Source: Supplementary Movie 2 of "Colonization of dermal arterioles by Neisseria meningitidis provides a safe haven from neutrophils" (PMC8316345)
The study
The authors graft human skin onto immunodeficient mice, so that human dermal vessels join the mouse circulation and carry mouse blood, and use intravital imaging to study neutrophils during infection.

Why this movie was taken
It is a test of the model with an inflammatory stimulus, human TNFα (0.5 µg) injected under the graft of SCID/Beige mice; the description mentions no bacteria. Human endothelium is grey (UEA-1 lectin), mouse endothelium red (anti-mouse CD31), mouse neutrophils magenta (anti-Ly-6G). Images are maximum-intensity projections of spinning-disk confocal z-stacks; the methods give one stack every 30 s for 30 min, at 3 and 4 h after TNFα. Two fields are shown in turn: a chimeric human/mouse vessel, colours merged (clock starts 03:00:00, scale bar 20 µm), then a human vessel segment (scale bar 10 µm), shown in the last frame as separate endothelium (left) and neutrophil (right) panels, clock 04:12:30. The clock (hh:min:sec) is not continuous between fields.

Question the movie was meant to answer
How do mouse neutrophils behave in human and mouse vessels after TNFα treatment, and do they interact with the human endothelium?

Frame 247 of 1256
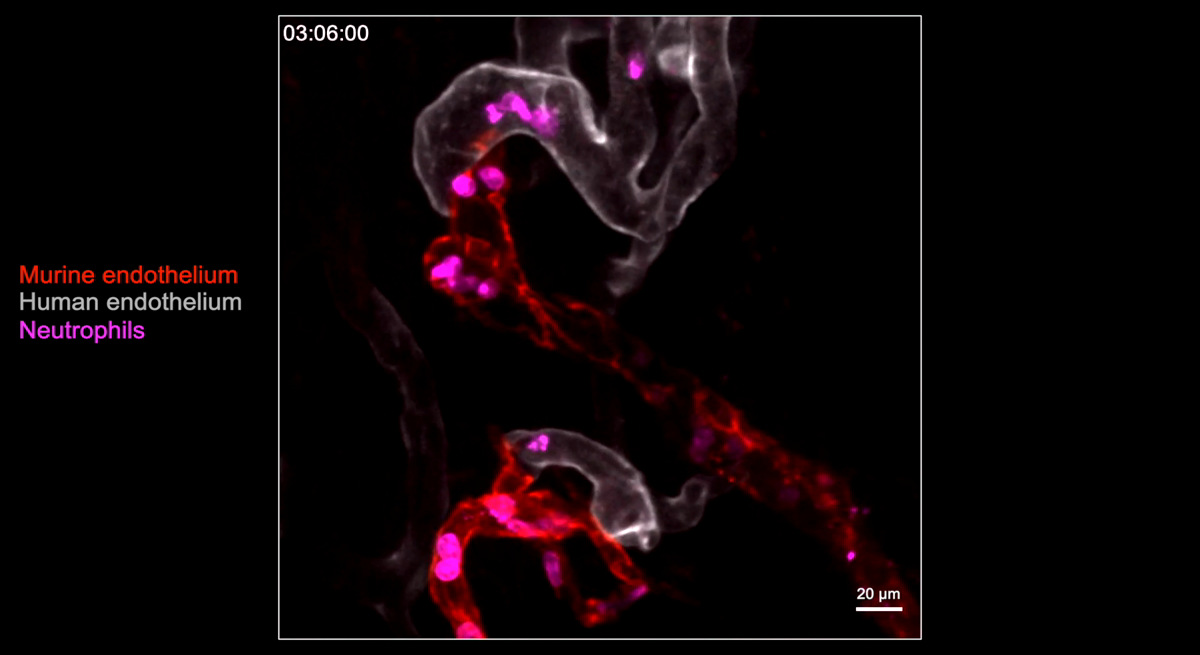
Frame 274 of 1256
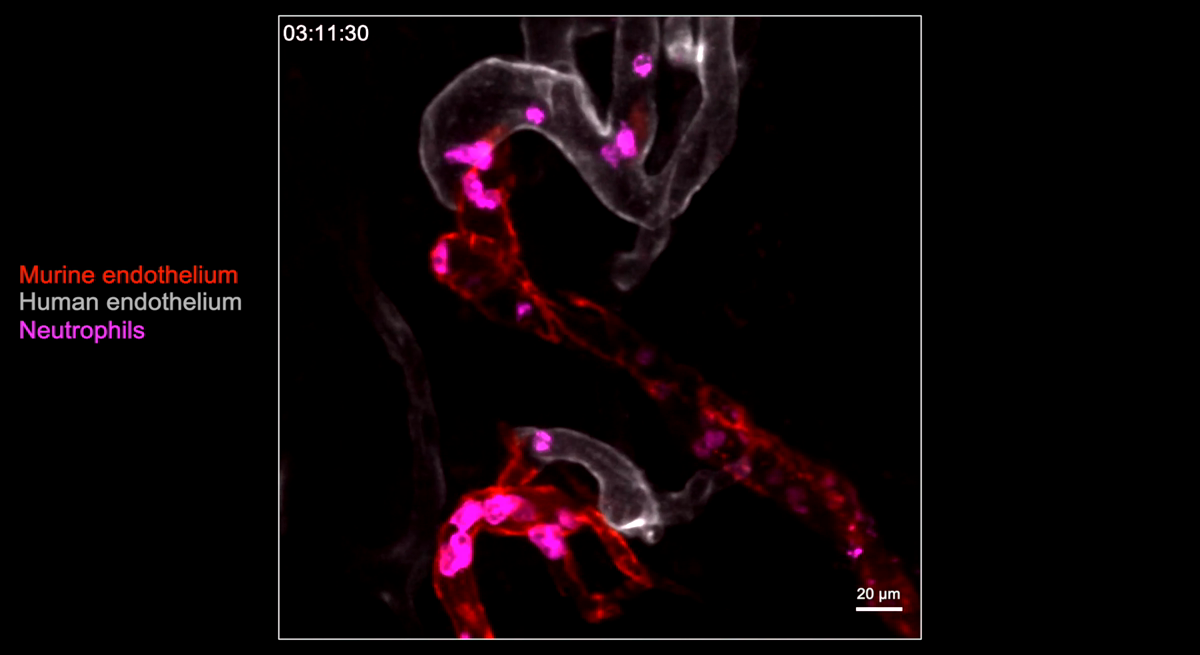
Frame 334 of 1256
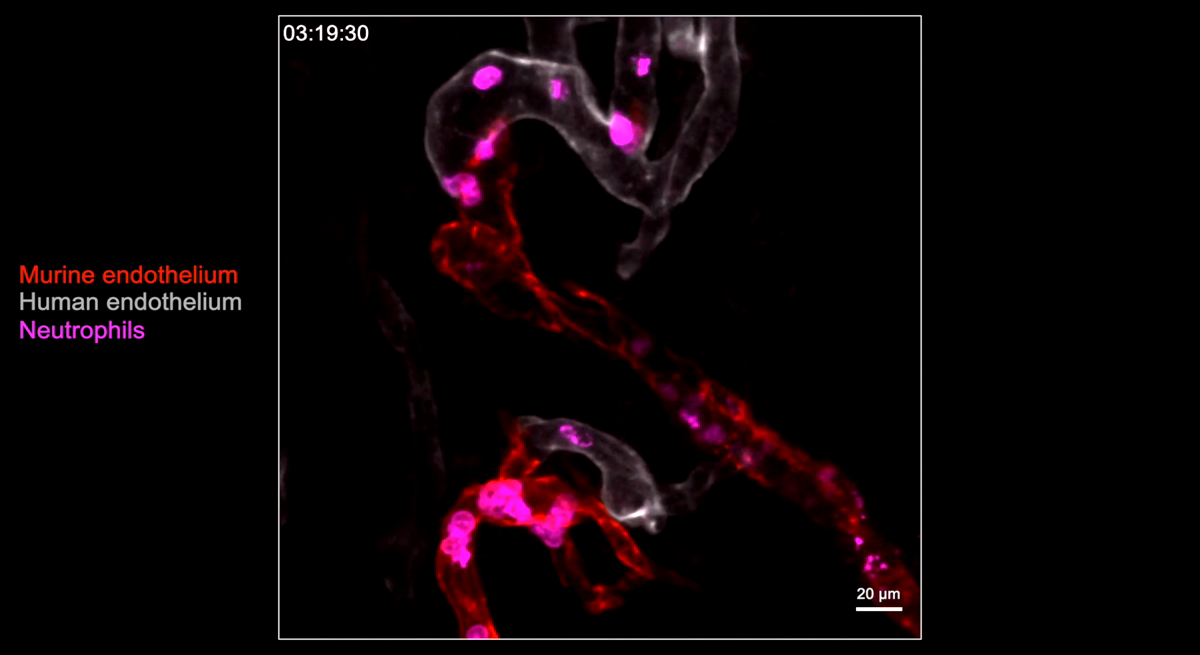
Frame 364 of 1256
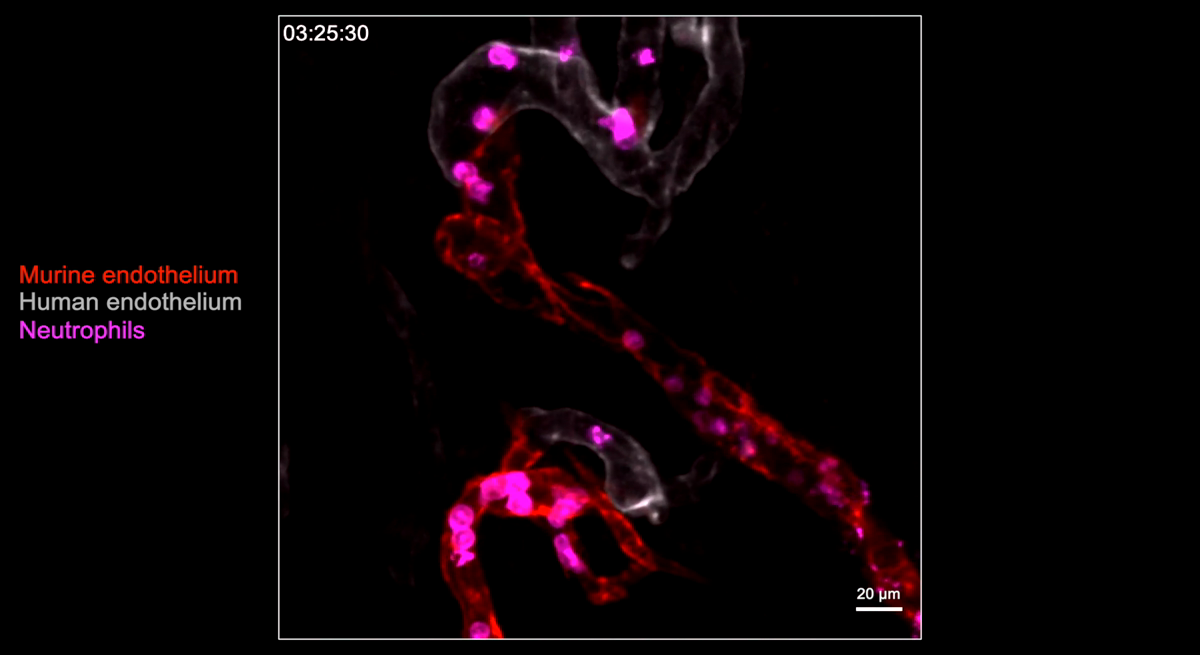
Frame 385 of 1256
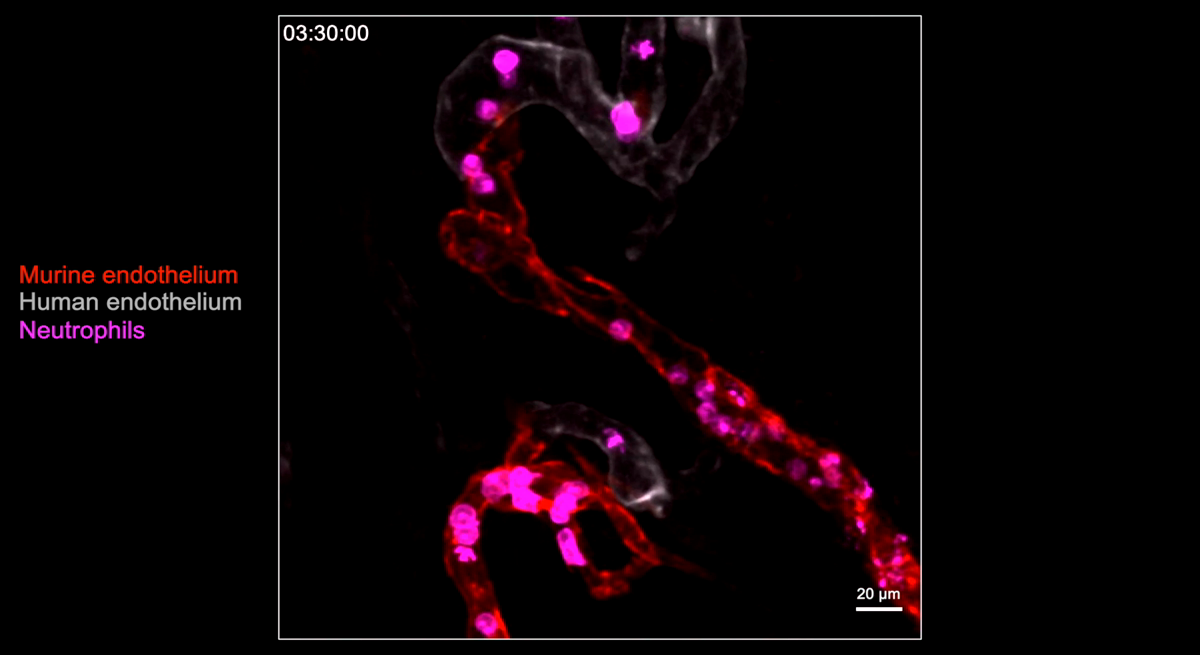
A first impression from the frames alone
CD31-positive patch assembles in a human vessel just after a neutrophil arrives. Seen: a neutrophil reaches the human fork by 03:07:30. CD31-positive specks collect beside it from 03:08:30, merge into a patch by about 03:10 and persist to 03:30. The replay shows the patch in the endothelial panel without the Ly-6G overlay. Established: mouse platelets carry CD31, and activated platelets and adherent neutrophils bind each other. Inference: the arrested cell may seed a small platelet or blood-cell deposit on TNFα-treated human endothelium without bacteria, which matters as a baseline for thrombosis in the infection model. Mouse endothelium drifting into focus remains possible, but the specks' gathering within 1.5 min fits it less well. Equally bright neutrophils nearby lack the signal, so bleed-through is unlikely.

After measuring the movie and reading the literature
Possible small clot in an inflamed human vessel
Once in one film of a bacteria-free, TNFα-treated human skin vessel, specks marked by mouse CD31, probably but not provably platelets, gathered into a lasting clump within about two minutes, and a nearby neutrophil came to lie against it.

What cannot be tested comes first. There is no platelet label, z-stack, untreated or unirradiated control, or second TNFα field with CD31. This is one event in one field, and its identity and cause are open.

The event itself is clear. A human branch lacking appreciable mouse CD31 signal for eight minutes shows three separate CD31-positive specks at 03:08:30. By 03:10 most of the signal lies in one patch that lasts to 03:30. After drift correction, integrated red excess runs 1,106, 2,956, 8,337, peaks near 10,800, and ends at 7,816; spread along the vessel falls by nearly half. The neighbouring human arm and the mouse vessels show no step. There is no Ly-6G overlap when the patch forms, and a bright neutrophil in the same branch is only slightly red.

Some measurements are less tidy. Grey signal at the site rises with the red, and a mask just upstream rises briefly. Overlap with the Ly-6G mass later reaches about half the patch. A contribution from tissue movement or overlap is therefore not fully excluded.

The first reader's causal story is weaker. A neutrophil is at the fork by 03:07:30, but the early specks average 22 µm from it and contact follows as the cell moves up the branch. By eye only about one of five Ly-6G positions in human segments has a patch (a check and overview). Another Ly-6G-positive cell had occupied the stretch three minutes earlier. Order in one case cannot separate seeding, attraction and coincidence.

Platelets are the best guess, at about 0.6. The anti-CD31 was given intravenously, thrombus platelets carry PECAM-1, and growth by accumulation suits them. A rolling monocyte fragmented by slice-by-slice imaging remains a serious rival. Light and dye injury could be the trigger.

Movie 6 offers only a loose parallel: an infected arteriole with a CD31-positive mass already present beside neutrophils. Movie 1 shows none evident.

The passages, Figs 1, 5 and 6, and readable supplement text I examined do not mention the patch. Figs 2, 3, 4 and 7 were not opened and the Peer Review File was unreadable. The nearest paper opened shows identified platelets aggregating near adherent neutrophils in inflamed mouse venules; the graft model is known to form platelet aggregates during infection. What is left is one filmed, bacteria-free example in a living human vessel, useful mainly as a caution about the baseline.

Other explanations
1. One CD31+ Ly-6G-negative leukocyte, e.g. a monocyte, rolling then arresting and broken into specks by slice-by-slice imaging. For: FWHM about 11 × 5 µm, three timepoints of assembly. Against: integrated signal rises about 7–10-fold; patch diffuse. No monocyte marker. About 0.2.
2. Light- or dye-induced platelet deposit. Same material, different trigger; no unirradiated control. About 0.2, nested within the platelet reading.
3. Mouse endothelium or other structure drifting into focus. For: vessel position and UEA-1 brightness drift all through; grey signal in the mask also rises. Against: changing specks and a rise to most of full signal in 90 s, no step in the adjacent arm or mouse vessels, no visible link to a red vessel. About 0.1; the z-stack is needed.
4. Debris left by the Ly-6G+ cell that occupied this stretch from about 03:02:30 to 03:05:30. For: same place, and one small red speck at 03:05:30. Against: about 3 min gap, no Ly-6G in the patch as it forms. About 0.07.
5. Ly-6G bleed-through or compression: zero initial overlap and a much weaker red excess in the neighbouring cell; cannot be excluded as a contributor once they overlap. About 0.03 as the sole cause.

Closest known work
Nearest: PMC6828708 (opened). In inflamed mouse cremaster venules, platelets preferentially aggregate downstream of adherent or just-detached neutrophils and merge into thrombi. Same: specks merging near a neutrophil. Differs: platelets identified and neutrophil dependence tested there; here human endothelium, CD31 only, one event.
PMC3554624 (opened): same graft model; CD42b+ platelet aggregates and thrombosis during infection, some aggregates away from bacteria; no thrombosis in 3 PBS controls. Fixed tissue, no TNFα-only movie.
PMC3176312 (opened): spinning-disk imaging in LPS liver, platelets on adherent neutrophils, aggregates as large as or larger than neutrophils.
PMC8431756 (opened): PECAM-1 in mouse thrombi, assumed to come from platelets.
PMC7911484 (abstract only): neutrophils and platelet thrombus on fixed TNFα-treated human endothelium.
PMC3401143 (abstract only): LPS-enhanced thrombosis in cremaster venules.
Left as new: one filmed formation of a CD31+ patch in a live, perfused human graft vessel after TNFα without bacteria.

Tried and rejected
Focus drift as the main cause: disfavoured by registration and neighbouring-region controls, not eliminated because grey signal also rises. Ly-6G bleed-through as the origin. Global display change or splice. Pure condensation of constant signal: integrated signal rose. Merged view and replay as two repeats: same event. Movie 6 as a replicate: infected, and the mass is already present at the first frame.

